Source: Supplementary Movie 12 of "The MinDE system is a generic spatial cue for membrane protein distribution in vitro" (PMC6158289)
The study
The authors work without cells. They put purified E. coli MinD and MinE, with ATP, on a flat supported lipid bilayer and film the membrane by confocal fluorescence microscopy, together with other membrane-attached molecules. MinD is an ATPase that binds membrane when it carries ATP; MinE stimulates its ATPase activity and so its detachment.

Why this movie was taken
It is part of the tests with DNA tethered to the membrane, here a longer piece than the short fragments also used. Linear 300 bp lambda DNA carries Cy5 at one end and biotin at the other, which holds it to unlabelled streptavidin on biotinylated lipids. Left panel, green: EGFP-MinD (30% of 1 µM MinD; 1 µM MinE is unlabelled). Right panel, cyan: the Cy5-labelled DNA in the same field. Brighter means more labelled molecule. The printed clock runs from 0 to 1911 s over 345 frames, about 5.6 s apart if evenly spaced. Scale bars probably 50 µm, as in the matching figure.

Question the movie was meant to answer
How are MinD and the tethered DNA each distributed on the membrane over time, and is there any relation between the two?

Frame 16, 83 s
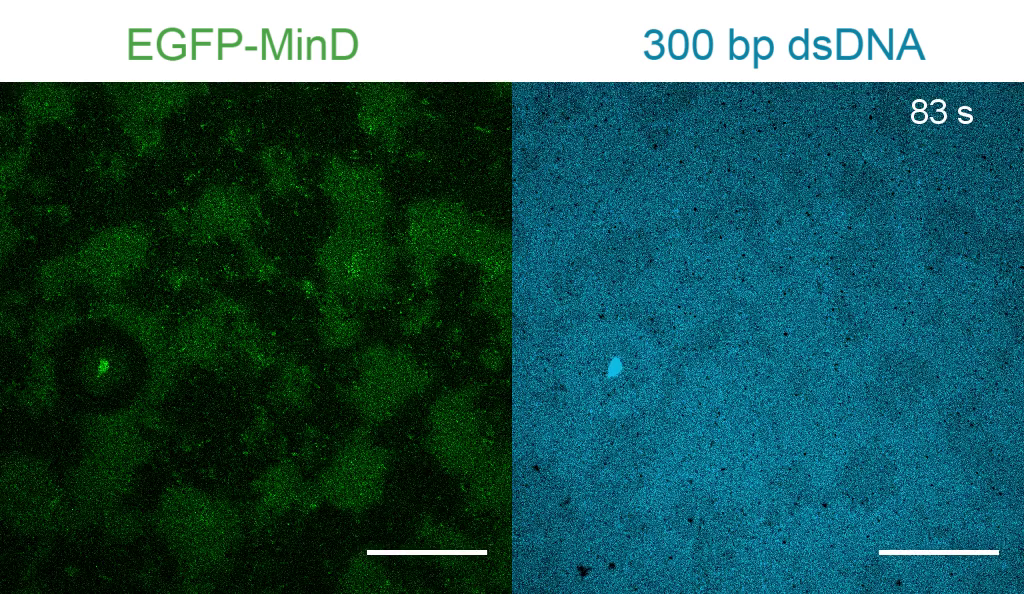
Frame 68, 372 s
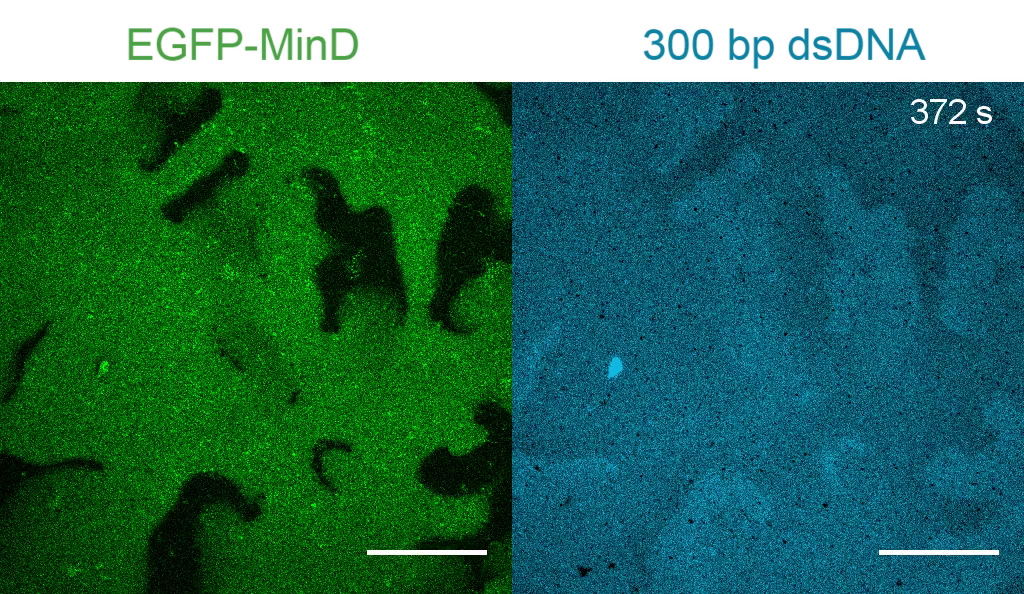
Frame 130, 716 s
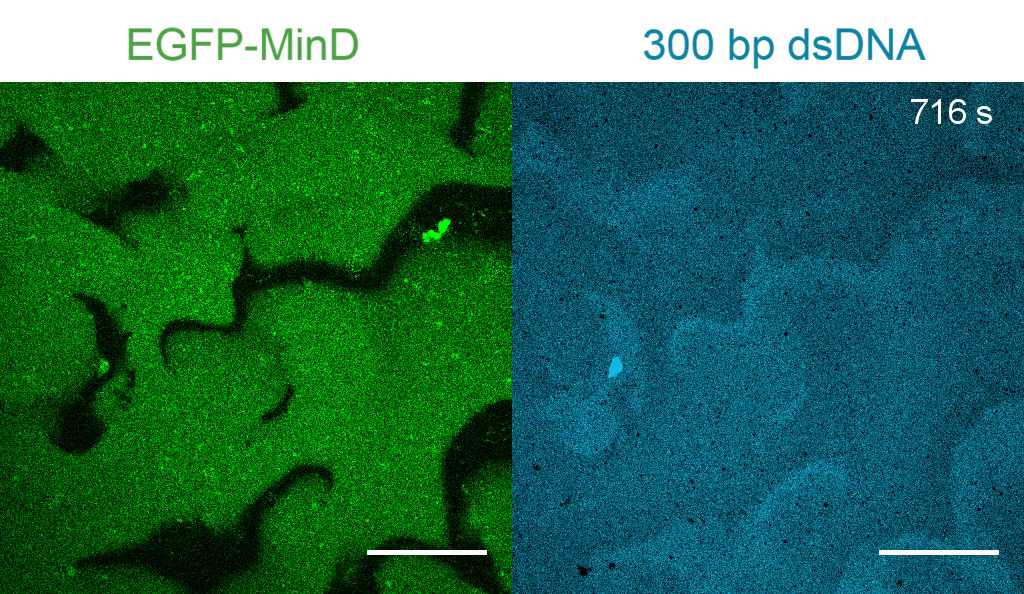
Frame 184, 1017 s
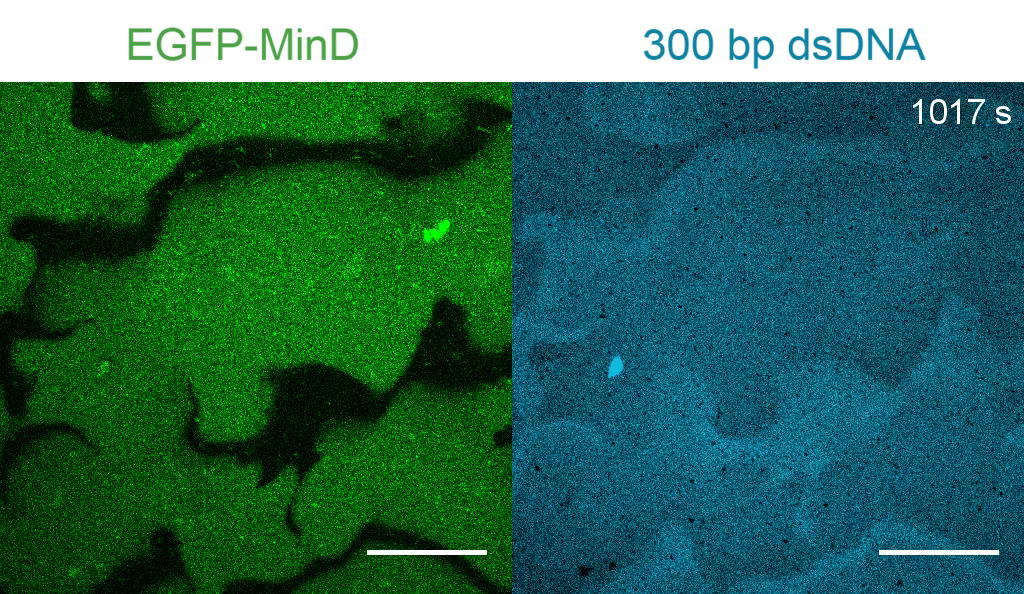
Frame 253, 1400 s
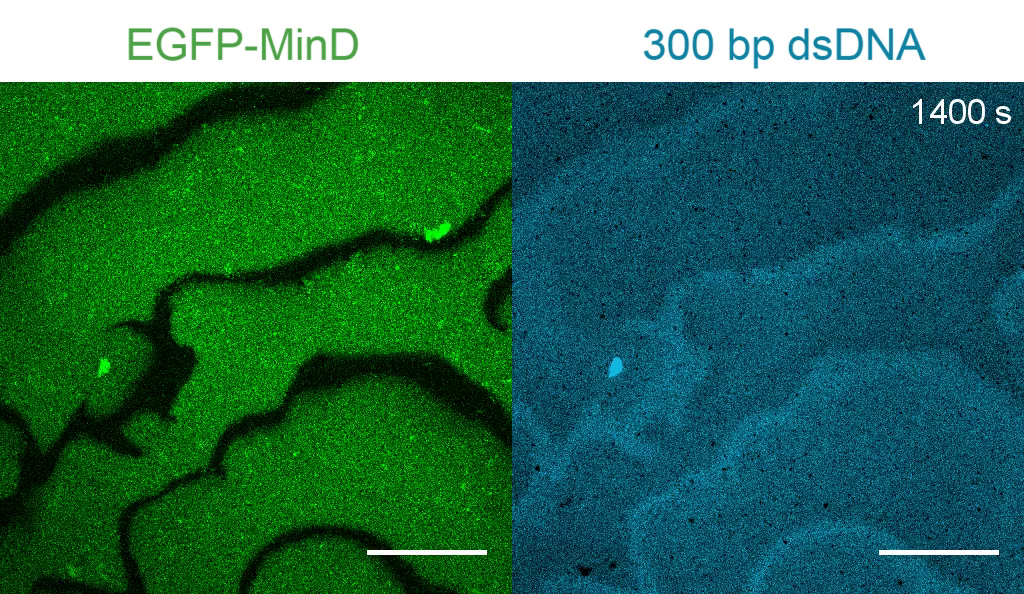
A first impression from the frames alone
DNA depends on MinD history as well as MinD density: it stays high behind the front and keeps falling after MinD has plateaued. Frames: at 161 and 322 s the whole disc behind the front is bright in DNA, although MinD has already partly refilled its interior. Notes: later the DNA keeps falling by roughly 10% while MinD is at its plateau, and is lowest just before release. One MinD brightness therefore goes with two DNA levels. Inference: either tethers re-equilibrate slowly over tens of seconds, or something unseen that rises late, such as MinE (known to accumulate toward the wave's rear), adds to the displacement. A simple footprint rule based on MinD alone would not give this loop.

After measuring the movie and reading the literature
DNA clears before Min release, fitting lateral transport
DNA tethered to a membrane keeps thinning out while the MinD coat beside it is steady, and a simple model in which the DNA slides sideways toward MinD-free gaps predicts most of this, although how fast the DNA really moves was never measured.

When MinD lets go of a patch of membrane, DNA tethered there brightens; when MinD returns, DNA dims. The reader claimed that DNA also depends on where in the cycle the patch is. That is correct. DNA falls across the MinD plateau in 615 of 626 tile-wave groups. On average it drops from 0.989 to 0.916 while MinD stays within 104-110 grey levels, and is lowest just before release. At equal MinD, DNA is up to 6% higher during refill than during release. At 161 s the strip ahead of the release front has 0.953 where similar MinD in the refilled centre has 1.000. Clipping, bleaching and repeated frames do not explain this.

All four other movies opened show the loop in the same direction. Exchanging mCh-MTS, one half-movie, lacks the late fall.

The cause is untested: no mobility was measured and MinE was not labelled. What I could test is prediction. I drove a lateral transport model with the filmed MinD: DNA can only spread sideways and is repelled by MinD. Fitted to the first half and scored on the second, it explains 77-81% of DNA variance, against 57-67% for a MinD footprint and 70-72% for a footprint plus a late ramp standing in for MinE. It beats both in at least 40 of 42 tiles, and in 42 of 42 for 30 and 2000 bp DNA at the offsets printed. The picture is simple: DNA beside a retreating MinD edge leaks into the opening gap, so the coat's rear drains before it detaches. The minimum comes earlier in slow waves, 9.7 s, than in fast ones, 4.2 s. Streptavidin returns 1 um2/s, a sensible value.

Several results go against it. The predicted loop is 1.5 to 2 times too large, and the ramp model matches its area better. The fitted mobility, 8-16 um2/s, is high for a lipid anchor. Modulation does not weaken in fast waves, and one-dimensional fits favoured a ramp. Field-average DNA did not look conserved, though focus changes spoil that test. A partly local signal change fits almost as well. So transport is the best single account, not a complete one.

The paper proposes this principle, a moving diffusion barrier, but shows DNA only as images and kymographs, in Fig. 6b and Supplementary Fig. 8f. Theory cited in PMC8155659 could not be opened. The finding is real and best read as a new example of a known mechanism.

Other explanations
1. Instantaneous footprint of MinD: excluded as complete; no loop, plateau fall 0.008 vs 0.065, loses in 40-42 of 42 tiles. 3%.
2. Slow local re-equilibration: R2 0.20 at k = 0.03/s, 0.45 at 0.1/s, up to 0.65 only when fast. 4%.
3. Late unseen component such as MinE: MinD plus ramp gets the fall (0.044-0.057) and loop area about right, and wins the added weight in the 1D fits, but predicts unseen pixels worse than transport (0.696-0.715 vs 0.774-0.805) and its weight is 0.00-0.03 once D is at the best value. With D forced to 4 it helps (0.505 to 0.574 at zero offset). The ramp is my guess at a MinE profile. 13% as main cause; a minor role is open.
4. Transport plus a local, non-lateral change of brightness or attachment: D 4 plus instantaneous term 0.728-0.782 and D 8 plus term 0.764-0.811, near or equal to the best transport-only value; in 2000 bp D 4 plus term (0.529) beats the best transport-only (0.514) at zero offset. It would allow a more ordinary D. 30% as a partial contributor, 8% as main cause.
5. Bleaching, illumination, saturation, channel offset: 2%.

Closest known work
PMC6158289 (source, opened): same movies and same principle of directionally biased diffusion of anchored molecules; no MinD-DNA loop, phase timing or transport fit.
PMC8155659 (opened): travelling Min waves transport 2xMTS(MreB)-mCherry; no DNA, no loop in the passages read. It cites Ramm et al. 2020, 'ATP driven diffusiophoresis: active cargo transport without motor proteins' (bioRxiv; not found by search, not opened) and Shih et al. 2019 (PMC6486496; tried, not in the open collection). By title, these probably hold the transport theory.
PMC9363008 (listing only): general ATPase-driven cargo theory. PMC10691731, PMC3854456 (listings only): MinD/MinE dynamics.
Left as new: the measured phase relation and its fit for tethered DNA.

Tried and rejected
1D travelling-wave fit: D of 115 (300 bp), 63 (2000 bp), 20 (30 bp), 0.99 (streptavidin); its added ramp took most of the weight in all three DNA movies. Less trusted than 2D because events of mixed speed and shape were pooled, but it counts against me.
Field-mean conservation test: r = -0.87 late here, with twice the pixel slope, which taken at face value opposes conserved lateral movement; +0.78 in 2000 bp. Common-mode focus probably dominates, so conservation is assumed, not shown. First global release (frames 13-20): DNA mean rose about 1% where a local rule predicts about 4%; only suggestive.
'Excess late dip' by linear extrapolation: unstable, negative in the slowest bin.
Dropping every second frame left D unchanged.

